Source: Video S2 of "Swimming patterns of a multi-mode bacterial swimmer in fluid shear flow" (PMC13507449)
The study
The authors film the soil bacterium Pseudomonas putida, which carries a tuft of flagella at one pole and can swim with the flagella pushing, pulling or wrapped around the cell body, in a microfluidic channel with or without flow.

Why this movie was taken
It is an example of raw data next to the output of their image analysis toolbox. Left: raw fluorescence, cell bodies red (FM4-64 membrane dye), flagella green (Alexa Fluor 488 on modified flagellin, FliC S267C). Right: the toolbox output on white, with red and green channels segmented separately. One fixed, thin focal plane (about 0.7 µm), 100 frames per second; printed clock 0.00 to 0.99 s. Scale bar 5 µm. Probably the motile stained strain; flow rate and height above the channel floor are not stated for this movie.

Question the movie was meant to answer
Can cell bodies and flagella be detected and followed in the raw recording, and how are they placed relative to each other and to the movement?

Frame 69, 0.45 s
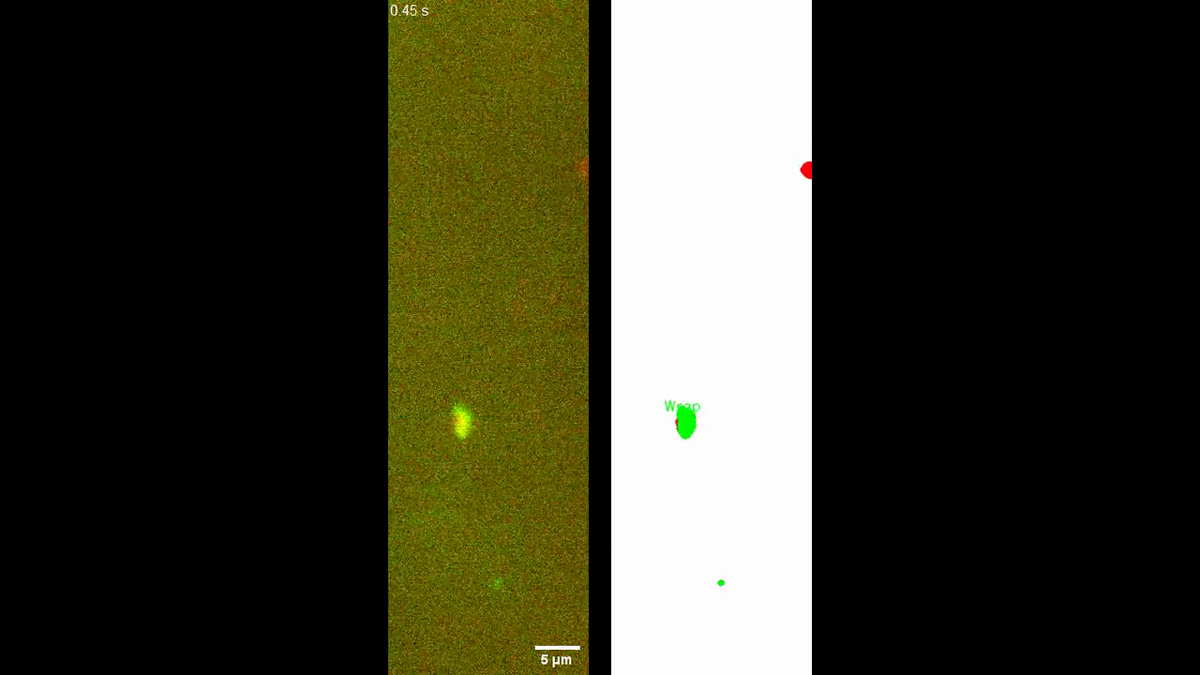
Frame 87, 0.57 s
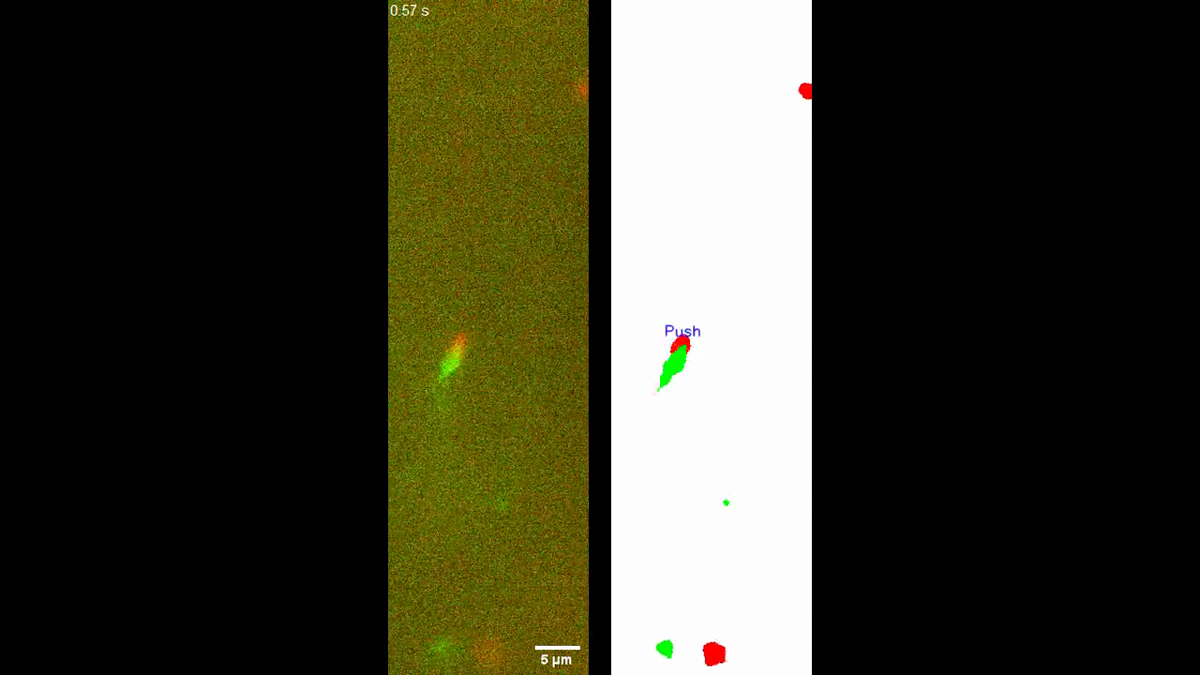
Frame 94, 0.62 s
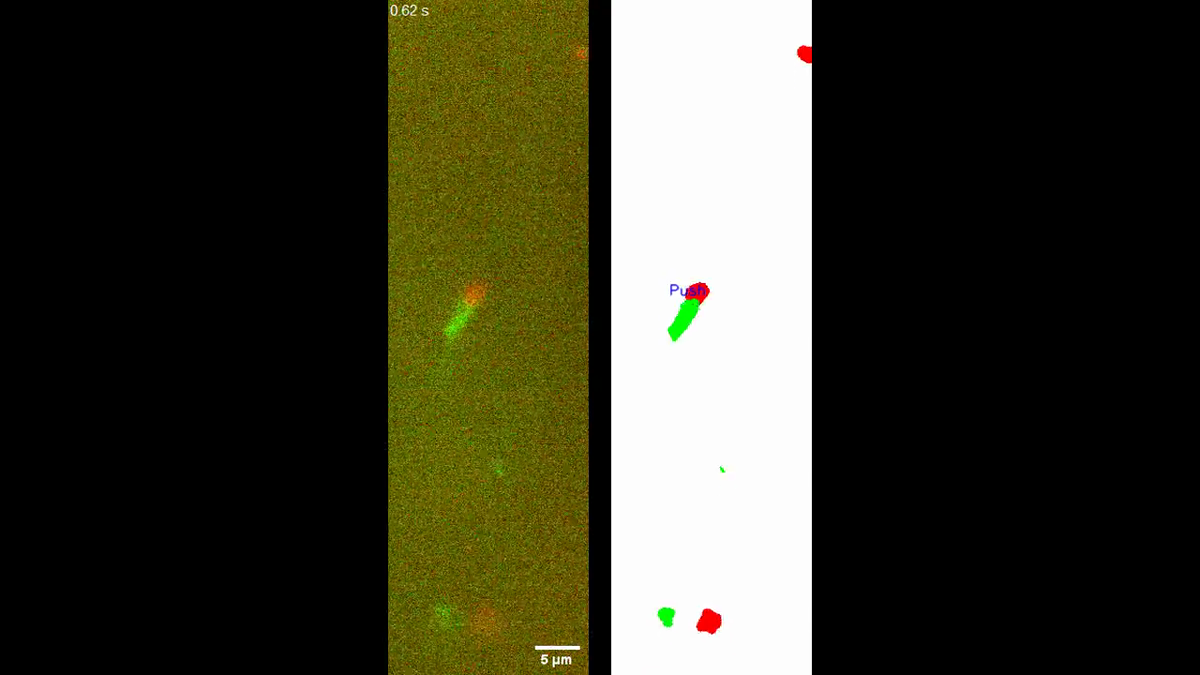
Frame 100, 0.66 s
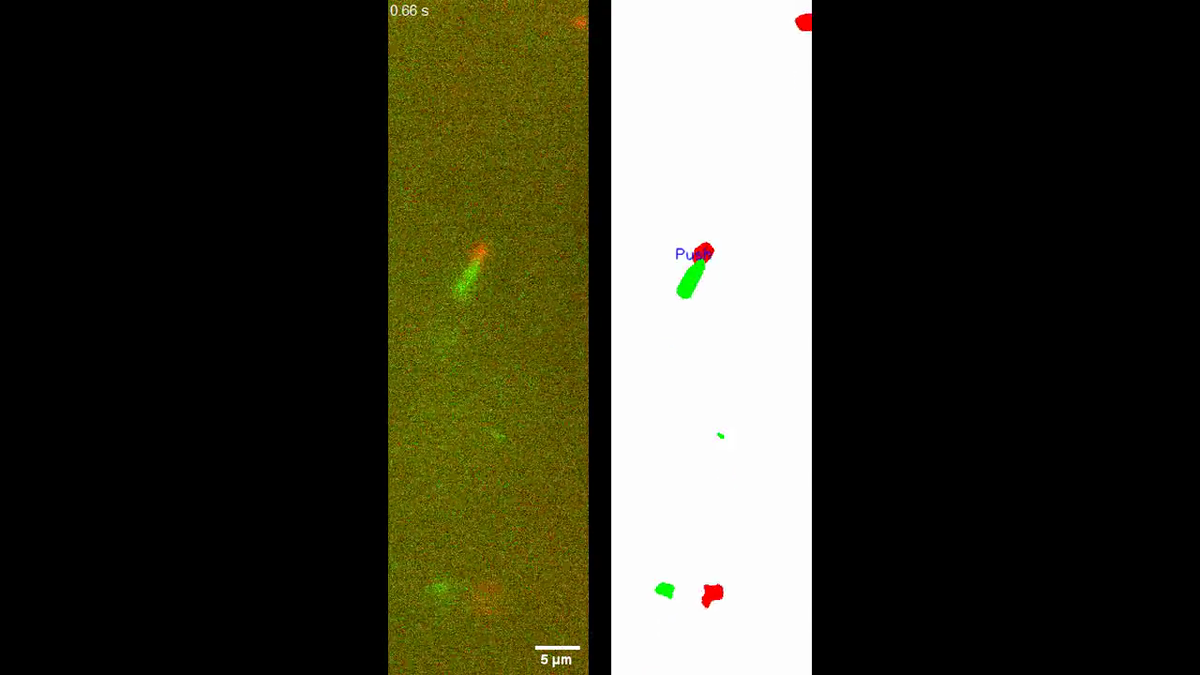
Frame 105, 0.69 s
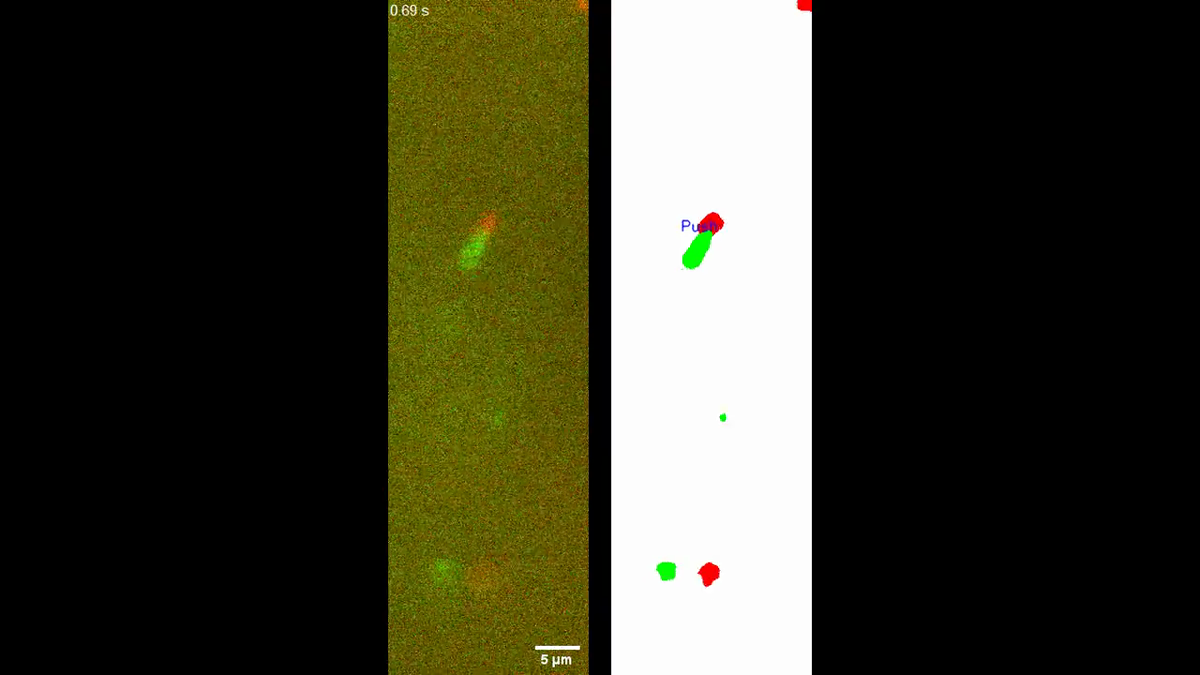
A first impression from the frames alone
Wrapped-to-push switch in flow, with body and tuft separating within about 50 ms and the velocity relative to neighbours changing sign. Seen: body and tuft overlap to about 0.53 s while the cell makes about 55 µm/s. The body then moves ahead at about 110 µm/s while the tuft keeps its old pace, and from about 0.58 s both overtake neighbours that travel at 65-80 µm/s. Sideways drift also changes sign. Established: P. putida wraps and unwraps by reversing its motors, and this reverses the swimming direction (PMC5711944). Inference: a motor reversal caught during transport by flow, so a switch could be read from deviation from neighbours as well as from shape.

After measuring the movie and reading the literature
Bacterium unwraps its flagella and reverses in flow
While drifting in a stream, one soil bacterium unwound its flagella from around its body in about a twentieth of a second and went from lagging the flow to outrunning it, a reversal already known without imposed flow and one that this paper's own software reads by subtracting the flow.

What could not be tested comes first: there are no tracer beads, no 3D images and only one wrapped-to-push switch, in one cell of one movie. The other experimental movie has none (0 of 1).

Pseudomonas putida swims with a polar tuft that can push, pull, or wrap around the body. The first reader saw one cell go from wrapped to push while carried by flow, and read it as a motor reversal.

The observation holds. With duplicate frames removed, body and tuft overlap until 0.53 s, 0.28 µm apart on average, and the cell travels at 55 µm/s. The body then accelerates to 117 µm/s while the tuft centroid keeps 55 until 0.58 s; separation grows from 0.08 to 3.6 µm in five images. The green signal turns sideways, then stretches into a tail. Sideways drift changes from -6 to +26 µm/s, 20-30 ms after the speed kink, so the two do not flip exactly together. Neighbours show no such step at that moment, although several speed up by 20-42 µm/s about 50 ms later, perhaps a small shared fluctuation.

Most neighbours travel at 75-80 µm/s. The cell lagged and then outran them, for any assumed flow of 65 to 82. The in-plane turn is about 164°. Motion along the tuft-body axis agrees only roughly: implied flow is 78, 56 and 72 in three windows, and implied swimming 40-59 µm/s is about twice the published mean.

A faster layer would need about 20 µm of height in 50 ms (inference from the likely shear), and would not change shape. Hidden tilt may add to the extension. Red fading shows that focus changed later. Motor direction is inferred, not seen, and no influence of flow on the switch was tested.

The event is known. PMC5711944 describes this transition, with its whip-like stroke and near-180° turn, without imposed flow. The source paper restates it, labels it in this movie, and defines modes from flow-subtracted velocity and body-tuft distance. Figures 1-5, S3 and S4 do not plot a switch of this kind.

In mmc2, another cell goes push, pull, wrapped and loses its forward excess, but its pull and wrapped speeds barely differ from the neighbour's.

What remains is one timed example. It excludes a stop of 50 ms or more, but not the 25 ms pause one simulation needs (PMC9021275). It is a good illustration of known behaviour, not a finding.

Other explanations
1. Moved into a faster layer: about 2%. Flow of 78 fits h=20 µm at 3 s^-1 (parabolic profile in 100 µm gives about 80; inference, the condition is not stated). A gain of 62 µm/s then needs about 20 µm of height in about 50 ms, against a 0.7 µm depth of field. It explains neither the sideways sign change nor the shape change. A smaller later change of height is possible, since red fades.
2. Offset existed earlier and was hidden by tilt: about 4%. The green blob was already somewhat elongated (aspect 1.5-2.0) over the body, and tipping does not reverse in-plane velocity, but tilt may add to the apparent extension. Not tested in 3D.
3. Pull-to-push rather than wrapped-to-push: about 4%. Mean offset 0.3-0.5 µm before, below the paper's 1.1 µm threshold (maximum 1.0), but a puller seen end-on would also overlap.
4. Tracking or display artefact: under 1%.
5. Flow or stage fluctuation: under 2% as the cause. Neighbours do rise by 20-42 at k=58-60, later than the kink at k=53-54 and by less.
6. Contact with the faint green patch behind: under 2%. A diffuse patch on that path is visible from about k=20, moves with the flow and is left behind.

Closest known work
PMC5711944 (opened, nearest): P. putida without imposed flow; a section and Figure 4 describe the wrapped-to-push transition: CCW rotation, a loop growing at the hook, a rapid whip-like stroke, turn centred on 180°, 15.5 µm/s wrapped and 25.4 pushing. Same event. Left as new: one timed example carried by flow. 
PMC13507449 (source, opened): same switch labelled in flow; no time course found. 
PMC9021275 (opened in passages): one-filament model of wrapping-pause-push; a pause under 25 ms fails to give push; turn 79 ± 11° against about 164° in plane here. 
PMC9765564 (word search in the paper found no matching passage): stator mutants and modes. 
PMC12820085, PMC12173485 (search abstracts only): wrapping in narrow passages; run-reverse in dynamic fluids.

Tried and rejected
Geometry as an independent flow measure: agreed with neighbours in the first window (78) but gave 56 and 72 in the next two, so the stronger claim was withdrawn. Pause at flow speed: 0 to 30-40 ms cannot be told apart; 50 ms or longer fits clearly worse. Exact simultaneity of forward and sideways reversal: not supported. Residual sign as a mode reader: unclear in mmc2 for pull and wrapped. Shed flagellum: the green patch is present long before. Bleed-through: none. Body axis while wrapped: too noisy.

